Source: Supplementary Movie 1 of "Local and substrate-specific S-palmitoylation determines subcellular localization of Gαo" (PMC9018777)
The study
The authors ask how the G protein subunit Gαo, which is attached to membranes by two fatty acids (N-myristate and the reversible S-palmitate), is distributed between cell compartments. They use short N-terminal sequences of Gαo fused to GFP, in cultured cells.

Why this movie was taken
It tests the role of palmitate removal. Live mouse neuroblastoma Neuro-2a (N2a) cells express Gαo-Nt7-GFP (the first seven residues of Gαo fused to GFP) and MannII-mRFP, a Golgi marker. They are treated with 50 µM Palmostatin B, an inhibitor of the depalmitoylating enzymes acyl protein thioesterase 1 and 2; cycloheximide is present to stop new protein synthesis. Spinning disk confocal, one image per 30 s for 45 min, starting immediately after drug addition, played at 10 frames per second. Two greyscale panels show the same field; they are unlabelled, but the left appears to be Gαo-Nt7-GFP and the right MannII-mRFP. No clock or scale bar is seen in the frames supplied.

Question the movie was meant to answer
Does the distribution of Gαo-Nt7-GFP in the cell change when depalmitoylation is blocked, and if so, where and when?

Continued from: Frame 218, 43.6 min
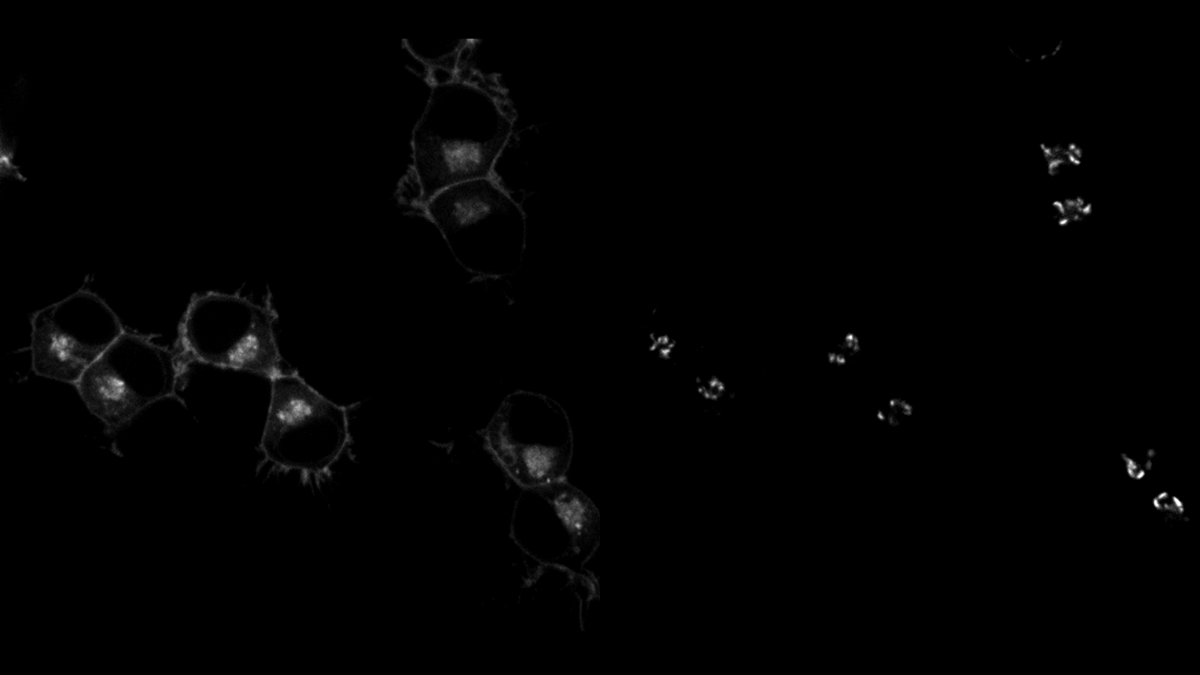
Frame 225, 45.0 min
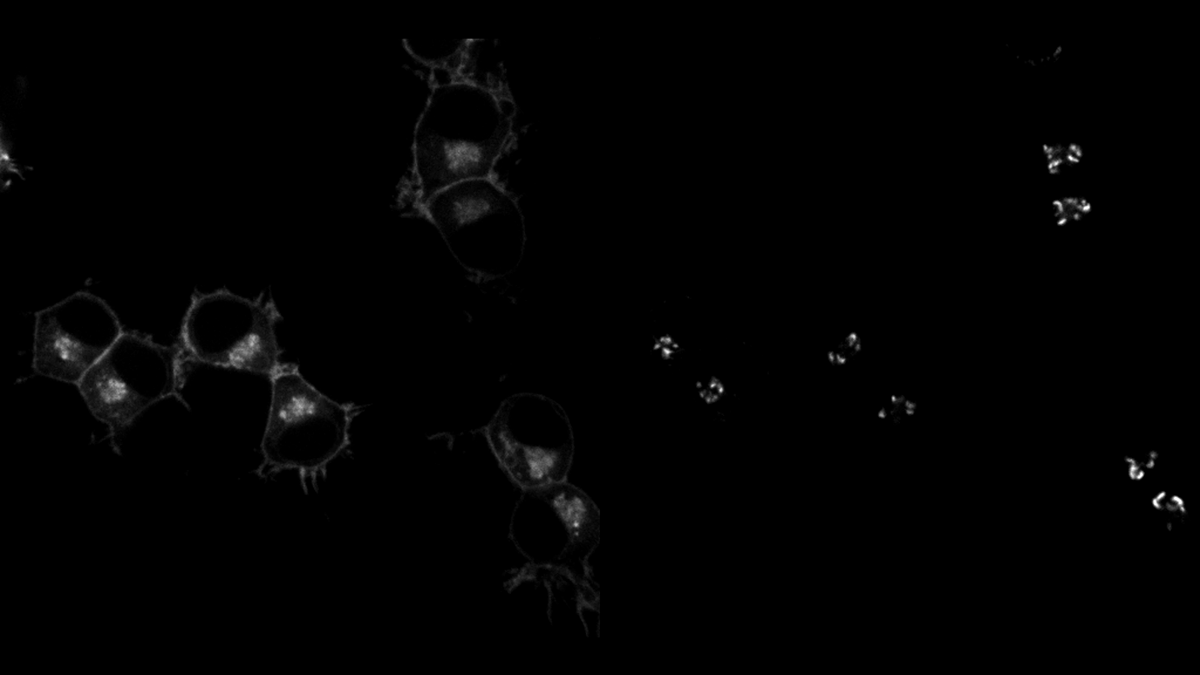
Gαo-Nt7-GFP does not redistribute further in the last minute and a half. The juxtanuclear patch is still its brightest site in every main cell, with haze on surrounding endomembranes, a thin plasma-membrane pool and dark nuclei. In all eight cells the patch is softer and wider than the MannII-mRFP pieces, in the left-hand group as much as in the others. In the lowest cell the marker ring opens into an arc without the reporter patch following it, which supports a partly separate, probably trans-Golgi or endosomal, location. The reporter-lined rings beside the nucleus of its neighbour are still present.

Surface remodelling continues: the lowest cell extends ruffles and long protrusions, and its neighbour shows a thin process reaching outward.

Over 45 minutes, the reporter therefore first brightens on the Golgi, peaking at about 10–20 min, and then falls there by 20–40% from the peak while haze around the Golgi at least doubles. The same sequence occurs in all eight cells. Total reporter in the left-hand cells stays level after 10 min, so bleaching does not explain the loss. Trapping of palmitoylated reporter on post-Golgi membranes would, with at most a modest plasma-membrane gain and no sign of release into the nucleus, although a faint soluble pool would not show. Quantification against untreated cells is still needed.

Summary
Gαo-Nt7-GFP reports where two lipids send a protein. Work on Ras suggests that palmitoylation traps it at the Golgi, vesicles carry it outward, and removal of palmitate lets it return (PMC12804145). Palmostatin B should block that return, while cycloheximide stops newly made reporter from refilling the Golgi.

At 0 min, the reporter sat mainly on MannII-mRFP-positive ribbons, with a weaker plasma-membrane pool. It first brightened there, by about a quarter at 10 min, peaking between about 10 and 20 min; in the left-hand group the other pools brightened too, so maturing GFP is a likely cause. From about 15–20 min the reporter parted from the marker in all eight cells: ribbons became soft, grainy patches between and beyond MannII-mRFP pieces that stayed crisp. Golgi intensity fell 20–40% from its peak, and haze around the Golgi at least doubled over the movie. In the left-hand group the Golgi share went from about half to a third while total reporter stayed level. Nuclei stayed dark and free cell edges gained little. The reporter therefore probably spread over endomembranes, as expected if palmitoylated protein leaves the Golgi and is not recaptured.

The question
The movie answers partly. The distribution does change: Gαo-Nt7-GFP loses its Golgi pattern and gains a diffuse pool around the nucleus. Comparing 0 and 10.4 min with 25.9, 37.6 and 45.0 min shows this best. The shift begins at roughly 15–20 min, continues to about 38 min, then levels off; it is partial but similar in every cell. Plasma-membrane gain is modest at most, clearest at the contact between the leftmost pair.

Bleaching and defocus do not explain it, since total reporter holds and MannII-mRFP stays sharp. The movie still does not show that depalmitoylation is the cause, because no vehicle-treated, cycloheximide-only cells are shown. In the paper's companion recording under the same treatment, MGNC-Nt7-GFP starts mostly at the plasma membrane, and its signal at the Golgi roughly doubles without a later fall, so the loss is not general to the treatment. Palmostatin B also inhibits ABHD17 enzymes (PMC4755737), so APT1 and APT2 cannot be singled out. A faint soluble pool would lie below the display's black level.

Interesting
First, the reporter fills the space inside MannII-mRFP rings, as in the fourth cell at 31.5 min and the lowest cell near 42 min. GAP-43, another doubly lipid-modified protein, resides at the trans-Golgi, plasma membrane and recycling endosomes (PMC2994833), so those are good candidates. I am confident of the mismatch, less of the compartment; co-imaging TGN46 and Rab11 would test it.

Second, MannII-mRFP shrinks to smaller pieces in the left-hand group, but much less in the lower pair. The marker area stays constant in the companion recording under the same treatment, so a direct drug effect on ribbon upkeep looks unlikely; ordinary remodelling, bleaching or movement out of the section are simpler. Z-stacks would separate these.

Third, one cell, the upper of the lower pair, builds a cluster of reporter-lined, MannII-mRFP-free rings beside its nucleus from about 30 min, which persists to the end. These may be macropinosomes or swollen endosomes returning plasma-membrane reporter inward, a route that needs no depalmitoylation. Confidence in their identity is low; fluid-phase dextran and macropinocytosis inhibitors would test it. The ring beside another Golgi at 10.4 min was brief and carried faint MannII-mRFP beads, so it is probably something different.

